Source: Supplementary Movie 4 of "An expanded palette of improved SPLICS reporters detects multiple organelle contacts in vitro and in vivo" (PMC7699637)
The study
The authors build split-GFP contact site sensors (SPLICS). Two non-fluorescent GFP pieces are placed on the outer faces of two different organelles and can form fluorescent GFP where those organelles lie close together. They test the sensors in cultured cells, rodent neurons and living zebrafish embryos.

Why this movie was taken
It is part of the time-lapse imaging of the short-range (about 8–10 nm) ER–mitochondria sensor in vivo. Living s1102t:GAL4 zebrafish embryos injected with pT2-DsRed-UAS-SPLICS-S-P2A ER–MT were anaesthetised, mounted in low-melting agarose and imaged by confocal microscope at 24 hours post fertilisation. Green is reconstituted GFP, reporting ER–mitochondria proximity; no red cell-filling marker is evident in the frames supplied. Single panel: a high-magnification inset from Movie 1, showing axons of Rohon-Beard sensory neurons. Recordings of this kind used one frame every 12–18 s for 10 min; the exact interval here is not stated and there is no printed clock or scale bar.

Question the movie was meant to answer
How does the ER–mitochondria contact signal in the axons behave over time, in position, shape and brightness?

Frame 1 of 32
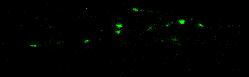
Rohon-Beard cells are early sensory neurons of the zebrafish spinal cord, and their long axons carry touch signals. In axons generally, the ER runs as a nearly continuous network of fine tubules, while mitochondria are separate organelles, some parked and others hauled along microtubules by kinesin and dynein. Where the two membranes are tethered, they exchange calcium and lipids and can mark sites of mitochondrial division. The sensor places one GFP fragment on the outer mitochondrial membrane and its partner on the ER, so fluorescence requires a gap of roughly 8–10 nm. The movie asks whether these contacts stay put, travel, change shape or vary in brightness.

At the start, the axons hold about ten distinct contact-positive spots, strung out in a loose band with dark gaps between them. This patchiness fits close apposition at scattered mitochondria, though neither organelle nor the axon outline is labelled here. Several spots are elongated along the band, probably following mitochondria aligned with the axon. In the close-up, two neighbouring spots of unequal brightness could be two mitochondria, perhaps in adjacent axons, or two domains on one. A single frame cannot show motion, and because reassembled split GFP is very stable, later dimming need not mean separation.

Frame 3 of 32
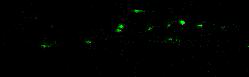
Contacts in these axons already show two behaviours: most are parked, while one travels. The contact at one end of the band moves along the axon toward the others by several times the shift of any neighbour, with the larger step first. It becomes fainter and more drawn out, while the brightest contact hardly moves, so embryo drift cannot explain the shift. New GFP takes minutes or longer to mature, so this is probably an existing contact carried by a mitochondrion on microtubule motors, with an ER tubule pulled or sliding along. The cell-body direction is unknown, so the frames cannot separate kinesin from dynein.

The close pair draws nearer together yet remains two spots, and the contact beside it stretches along the axon, perhaps as its mitochondrion lengthens or turns. Other small brightness changes are within flicker. A spot at the far edge probably moved into view, though focus could also reveal it.

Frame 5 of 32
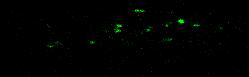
Contact transport in these axons now looks stop-and-go: the contact at the end of the band pauses, then advances again toward the others, with a faint part of its signal reaching ahead of it. Its nearest neighbour moves the same way, but with the larger step first. Motor-driven mitochondria in other axons pause and restart like this, so each contact is probably riding its own organelle. Several contacts in the opposite half of the band shift slightly the other way, mostly together and in the last step. Uniform drift cannot explain both directions, but this smaller shared shift could be local tissue movement rather than transport.

The close pair keeps nearly the same narrow spacing and remains two spots, so its earlier approach has not led to fusion and was probably jostling. The elongated contact beside it now shows two peaks, perhaps two ER-bound patches on one mitochondrion; the signal alone does not establish division. The edge spot has gone, most simply by leaving the field or focus, so its appearance reveals little about contact formation.

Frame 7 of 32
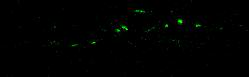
Contact transport speeds up in one axon and appears to start beside a parked partner. The travelling end contact makes a short step, then a longer one, more than halving the distance to its neighbour, which barely moves. It stays narrow and aligned with its path, as expected if a motor-driven mitochondrion carries its ER apposition along the microtubules.

In the close pair, one contact slides the same way and stretches out by the end, while its partner stays put. Their growing separation suggests two independently anchored mitochondria, making two domains on one rigid mitochondrion less likely. The contact with two peaks does not pull apart, so there is still no sign of division.

The earlier shared backward shift does not continue, which fits a brief tissue movement. Two weak contacts fade while one close to them brightens slightly, so uniform bleaching is not the explanation. Because reassembled GFP is stable, they probably left focus or spread out, though compression also degrades signals this weak.

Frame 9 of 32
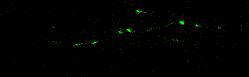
Contact movement in these axons changes hands: the end contact that had been speeding along slows to small steps, while the leading contact of the close pair makes the main run. That contact jumps forward and nearly stops, and its stretched signal shortens into a compact spot, as if the rear of a mitochondrion had caught up with its front. Its partner shifts only slightly the same way, no farther than the brightest contact does, so this may be local tissue movement and the partner is probably still anchored. The gap between the two first widens, then holds.

The contact beside the brightest one holds steady, then abruptly dims to a thin streak leaning toward it. It may have started moving that way and smeared during scanning, or dropped out of focus; the stability of split GFP makes rapid untethering a poor explanation. The brightest contact shifts slightly in the same step.

The two-peaked contact gathers into one main spot with a faint streak ahead. Its mitochondrion may have shortened or turned, though a small piece moving off is possible; division is not established.

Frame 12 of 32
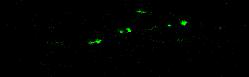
Transport brings one contact up against another without clear evidence of fusion. The contact at the end of the band takes a short step, then two longer ones toward its neighbour, which creeps the same way more slowly, until their signals touch. The rear mitochondrion is probably still motor-driven and catching up with a nearly parked one. The joined signal has a bright leading part and a thinner tail, so the organelles may be abutting, overlapping or passing in adjacent axons.

The contact that had dimmed to a streak beside the brightest one is compact again near its former place, so that dimming was temporary and the suggested run toward its neighbour did not happen. The two-peaked contact stretches out again without separating, favouring a flexible mitochondrion or uneven ER wrapping over division.

Two contacts beyond the brightest one persist, then in the last step the nearer vanishes and the farther almost does. The brightest contact enlarges in the same step and gains about as much signal as the nearer one loses. That match suggests the nearer mitochondrion moved in and now overlaps the brightest, a run of roughly two to three spot lengths between frames, although none of the passage was caught and a coincident focus change remains possible. The farther contact's dimming needs a separate cause, most simply focus.

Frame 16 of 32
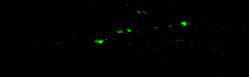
The travelling contact draws in alongside the contact it had reached, and the two now share one signal. The trailing part closes up first, mostly in the first step, while the leading part barely advances. The joined signal still shows two peaks, then becomes a single compact spot that creeps slightly forward and broadens again. The rear mitochondrion probably ran until it overlapped a nearly parked one, in the same axon or an adjacent one. Fusion is possible, but without a mitochondrial label or evidence of mixing, overlap below the resolution looks the same. The faint speck ahead of it comes and goes, so it is not evidence of a fragment leaving.

The close pair stays separate and nearly parked, its rear member shifting slightly back at the end. The two-peaked contact stays in place without dividing. Beyond the brightest contact, the farther speck returns weakly but the nearer contact does not, while the brightest keeps part of its gain. A lasting loss beside a lasting gain supports overlap of those two mitochondria over a brief focus flicker, without proving fusion. The small contact on the other side of the brightest fades, nearly disappears and returns weakly, which suits focus or compression better than untethering and re-forming.

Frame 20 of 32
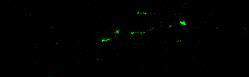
The joined contact starts travelling again, while the close pair separates. The joined signal barely moves at first, shortens into a compact spot, then advances in growing steps as it draws out into a thin band pointing at the pair's rear member. Its two peaks travel together, as expected of fused or abutting mitochondria, or of one pulled along the other's path; fusion remains unproven. This restart weakens the idea that it had finished its run.

The pair's rear member slips slightly backward, while the leading one moves forward, mainly late, and its signal fades and spreads into a faint beaded streak ahead. A motor may be pulling the front of this mitochondrion while its rear lags, thinning the ER-apposed signal, but a weak contact from farther along could contribute. The opposite movements rule out simple drift and support two separate organelles.

The two-peaked contact remains parked and undivided; the brightest only changes outline slightly, perhaps its mitochondrion turning.

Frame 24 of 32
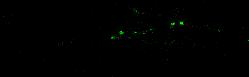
The joined contact comes apart as it travels, which weakens the case for lasting fusion. Its brighter rear part advances in nearly even steps, while a much fainter front part runs ahead, leaves a dark gap, then almost vanishes. Two overlapping mitochondria probably separated, one carrying little ER-apposed signal, though fission of a fused organelle would look similar. The front part passes slightly to one side of the pair's rear member, perhaps on a parallel track.

That rear member dims, then brightens while creeping forward, probably by turning or refocusing; part of its last step is a shift shared with the brightest contact. The leading member's streak breaks into weak specks near its old place, so no long run is established. The two-peaked contact fades and shortens toward its rear.

The brightest contact appears to split: in the last step a second, comparably bright spot appears beside it on the side of the weak contact, and the brightest loses about as much signal as that spot gains. The combined signal hardly changes, so redistribution of existing apposed membrane is likelier than a new organelle simply coming into focus, and GFP matures too slowly for a new contact. One mitochondrion may be stretching or dividing, or two that overlapped may be moving apart; the signal cannot separate these.

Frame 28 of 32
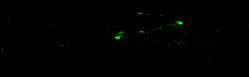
The travelling contact draws almost level with the pair's rear member, but seems to be passing it on a neighbouring track rather than merging. It wavers at first, then advances in the last two steps and ends larger and brighter, while the rear member stays nearly parked and is dimmer than at the start. A motor-driven mitochondrion sliding past an anchored one would look like this. The brightening probably reflects better focus or a more compact organelle, since GFP matures too slowly to report new contacts here.

The leading member's scattered specks line up as a thin streak, gather into a short two-peaked contact, then fade. This suits one flexible mitochondrion stretching and recoiling better than permanent fragmentation, although the organelle is unlabelled. The formerly two-peaked contact is a single short streak creeping forward, still without division.

The second spot beside the brightest contact weakens and spreads in the first step, partly recovers, then disperses into specks. As its compact signal goes, the brightest contact first dims with it, then regains much of its earlier signal, elongates and steps back toward the close pair. The organelle may have stretched out and gathered itself again, although the shared dimming also suggests a focus change. A weak beaded line now runs from that side of the brightest contact toward the leading member, perhaps a thin shared axon path.

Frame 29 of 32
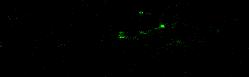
The brightest contact, parked for most of the movie, probably makes a sudden run back toward the close pair. Its old place goes dark in one step, and a compact spot of similar brightness appears roughly two to three of its own lengths away, on the faint beaded line that already led toward the pair's leading member. A motor pulling a mitochondrion with its ER apposition intact would look like this, in the direction opposite to the earlier runs. The move fell between frames, so one organelle leaving focus as another enters cannot be excluded, but it would need two matched changes at once. Uniform drift cannot explain it, because the other contacts shift little or forward. A weak remnant stays near the place of the second spot, so not all the nearby signal moved.

The travelling contact has not joined that run. It creeps forward until it lies directly beside the pair's rear member, and the two appear as a pair of parallel bands, dimmer together than before. Two separate bands support passing on neighbouring tracks over merging; the dimming probably reflects focus or a turning organelle, since reassembled GFP is stable.

The formerly two-peaked contact tightens into a small spot, still without evidence of division.

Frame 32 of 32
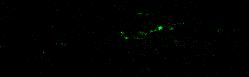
The brightest contact has probably paused after its backward run: it holds almost still at first, then creeps slightly farther the same way. It stays compact and bright, so the ER apposition survives both run and pause. The weak signal left behind it gathers into a small separate spot that shifts slightly in the same direction, perhaps a second organelle on the same path or a trailing part of the first. On the other side, a beaded signal brightens between the brightest contact and the pair's leading member, probably a thin mitochondrion or several along one track, not proof of joining.

The travelling contact edges past the pair's rear member. The two parallel bands fade into two points, and the traveller's point moves forward while the other stays in place. This is the clearest sign that the two are independent organelles passing rather than fused. Their fading probably reflects thinning or loss of focus; untethering is not shown. The formerly two-peaked contact fades in place to a thin streak.

Across the movie, contacts pause, run, reverse, pass and change shape independently, while brightness alone remains a poor measure of tethering.

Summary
SPLICS reports places in Rohon-Beard axons where the outer mitochondrial membrane lies about 8–10 nm from the ER. Those contacts probably ride on mitochondria moved by microtubule motors or held by anchors, with ER attached. No clock is printed; at 12–18 s per frame, 32 frames would span about 6–9 min.

About ten patchy contacts are visible in frame 1. The end contact then travels in bouts, nearing its neighbour by frame 7 and sharing one signal with it by frame 16. The close pair separates between frames 5 and 9, its leading member running while its partner stays. At frame 12 the contact just beyond the brightest one vanishes as the brightest gains a similar amount of signal, so the two probably came to overlap. The joined signal resumes travel by frame 20 and separates by frame 24, so lasting fusion is unlikely. Also at frame 24, the brightest contact appears as two spots sharing its former signal, and is mainly one again by frame 28. At frame 29 the brightest contact probably runs backward, toward the close pair, and then stays there. The travelling contact meanwhile slides past the pair's rear member by frame 32. Fewer contacts remain clear at the end.

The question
The movie answers the question partly. Position is clearest: contacts move independently, and some travel while others remain parked (frames 1–9, 12–20), and a parked contact can shift abruptly (frames 28–29). Uniform embryo drift cannot explain this. Shape also changes: contacts elongate, show two peaks and become compact again (frames 5–12, 20–28), although mitochondrial turning, overlap or fine division cannot be distinguished. Brightness fluctuates, and the summed signal falls by about half over the movie, through bleaching, focus or both. Some paired changes conserve signal (frames 11–12, 23–24) and are better explained by contacts joining or parting than by focus. Other losses and returns (frames 9–16, 24–28) could reflect focus, organelle tilt or compression. Reassembled split GFP is poorly reversible and slow to reconstitute [PMC5988678], so it is a poor reporter of separation or of brief new contacts. The movie therefore supports mobile, changing contacts, but does not establish their formation, dissolution, fusion or division.

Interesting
First, the sustained runs through frame 28 mostly go one way along the axons, but the abrupt move at frame 29 goes the other way. Both kinesin and dynein may therefore act here, or differently oriented axons may lie together. I am moderately sure of the early bias and of the reversal, but few contacts were followed. Later work with these sensors notes that overlapping bundles make direction hard to assign in zebrafish [PMC11950385]. Tracking many contacts in singly labelled axons, then inhibiting each motor, would test it.

Second, contacts come together, share a signal and later separate (frames 12–24 for the travelling contact, and perhaps the brightest one over the same frames). This could be passing, brief docking or transient fusion. Confidence is high for close approach, low for interaction. Photoconverting one mitochondrion's matrix and looking for exchange would distinguish them.

Third, contacts sometimes lengthen around a run and become compact on slowing (frames 7–9, 20, 28–29). Motors may pull a flexible mitochondrion while part of it or its ER tether resists. Confidence is low because scanning blur can also lengthen moving spots. Faster volumetric imaging with ER and mitochondrial markers could test this, alongside a reversible contact sensor to check whether split GFP itself stabilises the tether.

